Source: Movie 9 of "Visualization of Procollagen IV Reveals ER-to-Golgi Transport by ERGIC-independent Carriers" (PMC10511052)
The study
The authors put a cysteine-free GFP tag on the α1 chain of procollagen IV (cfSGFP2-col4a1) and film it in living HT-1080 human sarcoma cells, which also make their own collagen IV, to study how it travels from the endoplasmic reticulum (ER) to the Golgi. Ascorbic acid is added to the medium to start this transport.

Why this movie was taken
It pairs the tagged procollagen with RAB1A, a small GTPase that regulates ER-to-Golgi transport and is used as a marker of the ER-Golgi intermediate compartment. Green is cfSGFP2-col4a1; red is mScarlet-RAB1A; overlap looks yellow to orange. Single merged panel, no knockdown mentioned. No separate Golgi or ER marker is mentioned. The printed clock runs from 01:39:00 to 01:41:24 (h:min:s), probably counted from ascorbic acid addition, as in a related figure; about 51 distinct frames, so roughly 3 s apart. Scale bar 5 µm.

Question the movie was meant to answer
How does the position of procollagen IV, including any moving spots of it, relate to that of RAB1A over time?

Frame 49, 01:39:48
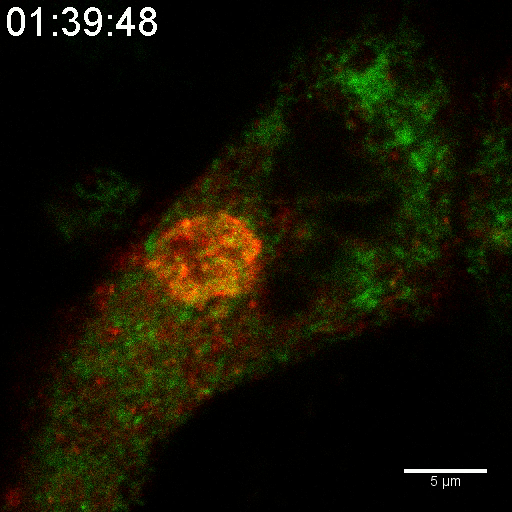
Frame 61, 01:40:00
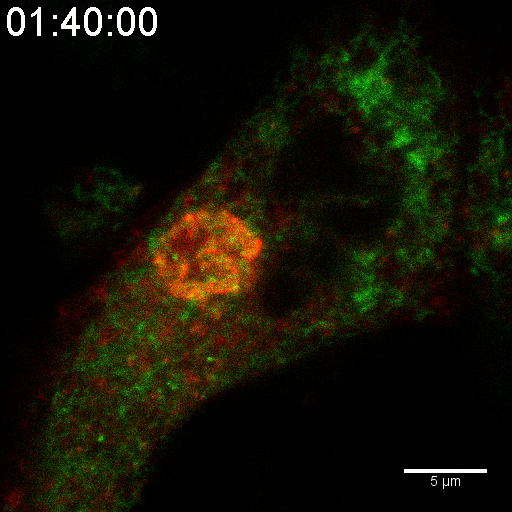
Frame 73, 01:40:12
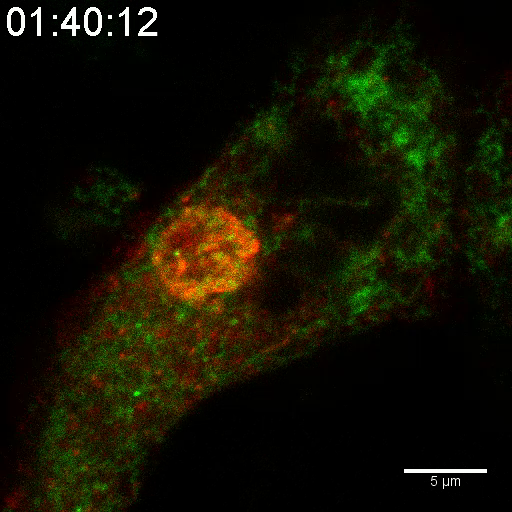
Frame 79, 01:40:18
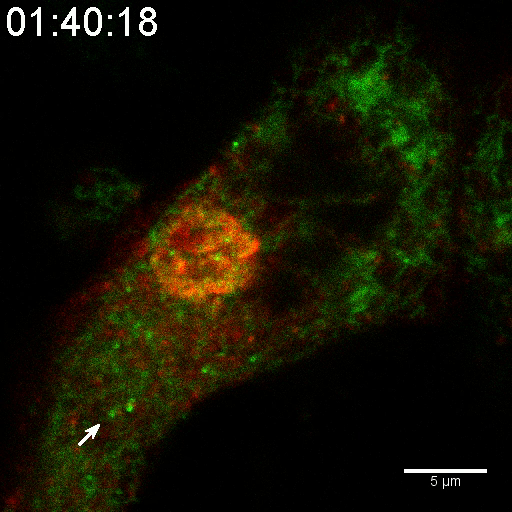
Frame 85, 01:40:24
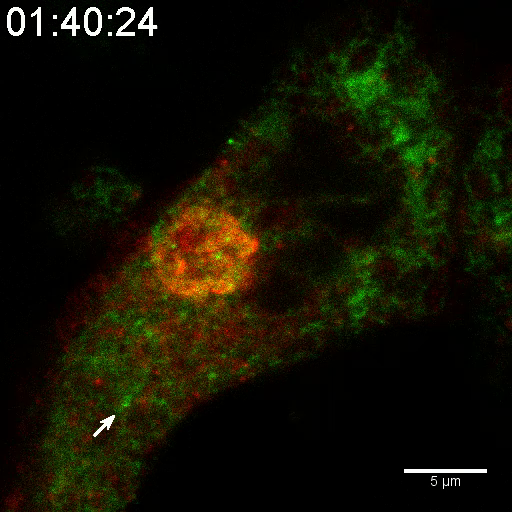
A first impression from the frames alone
A lasting procollagen patch beside a RAB1A patch forms a possible two-part arrival site. Seen: a soft procollagen patch with little RAB1A sits just outside the cluster in many frames, with a RAB1A-richer patch close beside it. Both can be found well before and after the arrowed carrier appears there at 01:40:36. The carrier stops within about 1 µm of both, between or next to them, rather than at bare Golgi rim. At about 01:41:06 the procollagen patch looks hollow or ring-like. Inference: this could be a peri-Golgi ER exit site paired with intermediate compartment, a landing site where large cargo is handed over, or a loop of ER. If it is a landing site, RAB1A could act at the destination while the travelling carrier has little of it. One arrival cannot show preference.

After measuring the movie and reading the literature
Lasting procollagen spot beside Golgi; arrival site unproven
In one cell a small procollagen-rich patch sits just outside the Golgi-like cluster in all 25 images, near a RAB1A-containing bump on the cluster, but short-lived procollagen spots do not appear there clearly more often than chance, so nothing yet shows that it is a docking site.

The landing-site test did not come out in favour of the idea, and the markers that would identify the patches are absent from this movie.

Procollagen IV travels from the ER to the Golgi in small carriers that, by the authors' count, almost never carry RAB1A (3 of 171). The first reader asked whether the arrowed carrier lands at a lasting procollagen patch paired with a RAB1A patch.

The green patch is real in this one cell: it is present in 25 of 25 distinct images, 6 s apart, 0.6-1.0 µm outside the rim, with about 2.3 times the procollagen of its surroundings and background RAB1A. It is the strongest of 38 tracked green maxima, but another rim patch equals it. The 'RAB1A patch' is a bump on the cluster that holds procollagen too.

Three details need correction. The carrier is 0.55 µm from the bump but 1.34 µm from the green patch. It is bright there in one image, after a 5.5 µm jump, so neither stopping nor its identity is secure. The patch is not hollow in any of nine images measured, by a profile that detects a simulated ring.

Do spots favour this place? Of 16 short-lived spots at the rim, 5 fall near the pair and 2.9 are expected by area (P 0.15; stricter thresholds P 0.12 and 0.22). One of the five is the arrowed spot that defined the place. An earlier version that missed it gave 3 of 18 against 3.0. These spots are not all arrivals, and the numbers could hide a modest preference. The green patch shows no lasting rise afterwards, and the bump is weakest around the arrival.

Other movies disagree. In Movie 8 one carrier ends beside a lasting procollagen rod about 1.1 µm from an ERGIC53 blob. In Movie 11 two marked carriers meet the cluster edge with no obvious patch. Movie 10 has similar patches but no scorable arrival.

The best-supported account, about 70%, is a procollagen-rich piece of ER, perhaps an exit site, beside an ordinary lobe of the cluster. Its ER identity and any role in delivery are untested. Stable intermediate compartment beside exit sites and a central Rab1 compartment as entry point are already described (PMC6182704). Suppl. Fig. 8A shows the green patch without remark. What is left as new is one example of that arrangement with procollagen IV, not a demonstrated arrival site.

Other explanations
(a) Peri-Golgi ER exit site coupled to intermediate compartment, not a landing site, about 20%. For: exit sites typically lie near early Golgi (PMC7619307 abstract); stable IC beside ERES is an existing model (PMC6182704). Against: about 2 µm spacing; no RAB1A rise at the green patch. Untestable here without SEC16/TANGO1/COPII labels.
(b) Arrival or handover site for carriers, about 6%. For: carrier 0.55 µm from the bump; a second transient spot between the patches at 108 s; slight excess, 5 of 16 against 2.9; Movie 8. Against: excess not significant (P 0.12-0.22) and absent in the first version (3 of 18 against 3.0); one carrier, one image, uncertain link; green-patch contrast after 96 s (35-46) is like 54-90 s (34-45); bump weakest around arrival; Movie 11. By area, 13% of rim positions are as close to some lasting green and some lasting red peak; 0.3% to this exact pair, a box drawn afterwards.
(c) Post-Golgi or degradative procollagen structure, about 4%. For: procollagen-rich, RAB1A at background. No marker to test it.
(d) Noise or artefact: rejected, 25 of 25 images, and the green patch is visible in Suppl. Fig. 8A.

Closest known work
Nearest: PMC6182704 (opened, passages), review: stable IC clusters beside ERES; moving Rab1 IC elements go to a pericentrosomal Rab1 compartment rather than directly to cis-Golgi. Same: lasting Rab1 membrane near the Golgi as an entry site. Left as new: only a procollagen IV-rich patch near such a lobe in one cell; no shown arrival role.
PMC7619307 (opened, passages): p115 binds Sec16A; exit sites near early Golgi. Differs: no procollagen arrivals in what I read.
PMC7390636 (opened, passages): cargo leaves stable ERES in Rab1 carriers. Differs: Rab1 on the carrier, other cargo.
PMC11930776 (opened, passages): procollagen X carriers with RAB1B and ERGIC53; cites a short-loop pathway without vesicles. Differs: carriers, not landing sites.
PMC4709264 (abstract only): TANGO1 brings ERGIC membrane to procollagen VII ER patches. Differs: export.
PMC10511052 (source, opened).

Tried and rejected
Ring shape: rejected by radial profile with simulated control. Best-shift ring score: could not separate simulated disc from ring, unused. First two spot detectors missed the arrowed spot, so the preference test was rerun until it was found; both results are given. Repeated frames collapsed to 25 images; drift under 4 px. Exact-pair chance value (0.3%) set aside as post hoc.

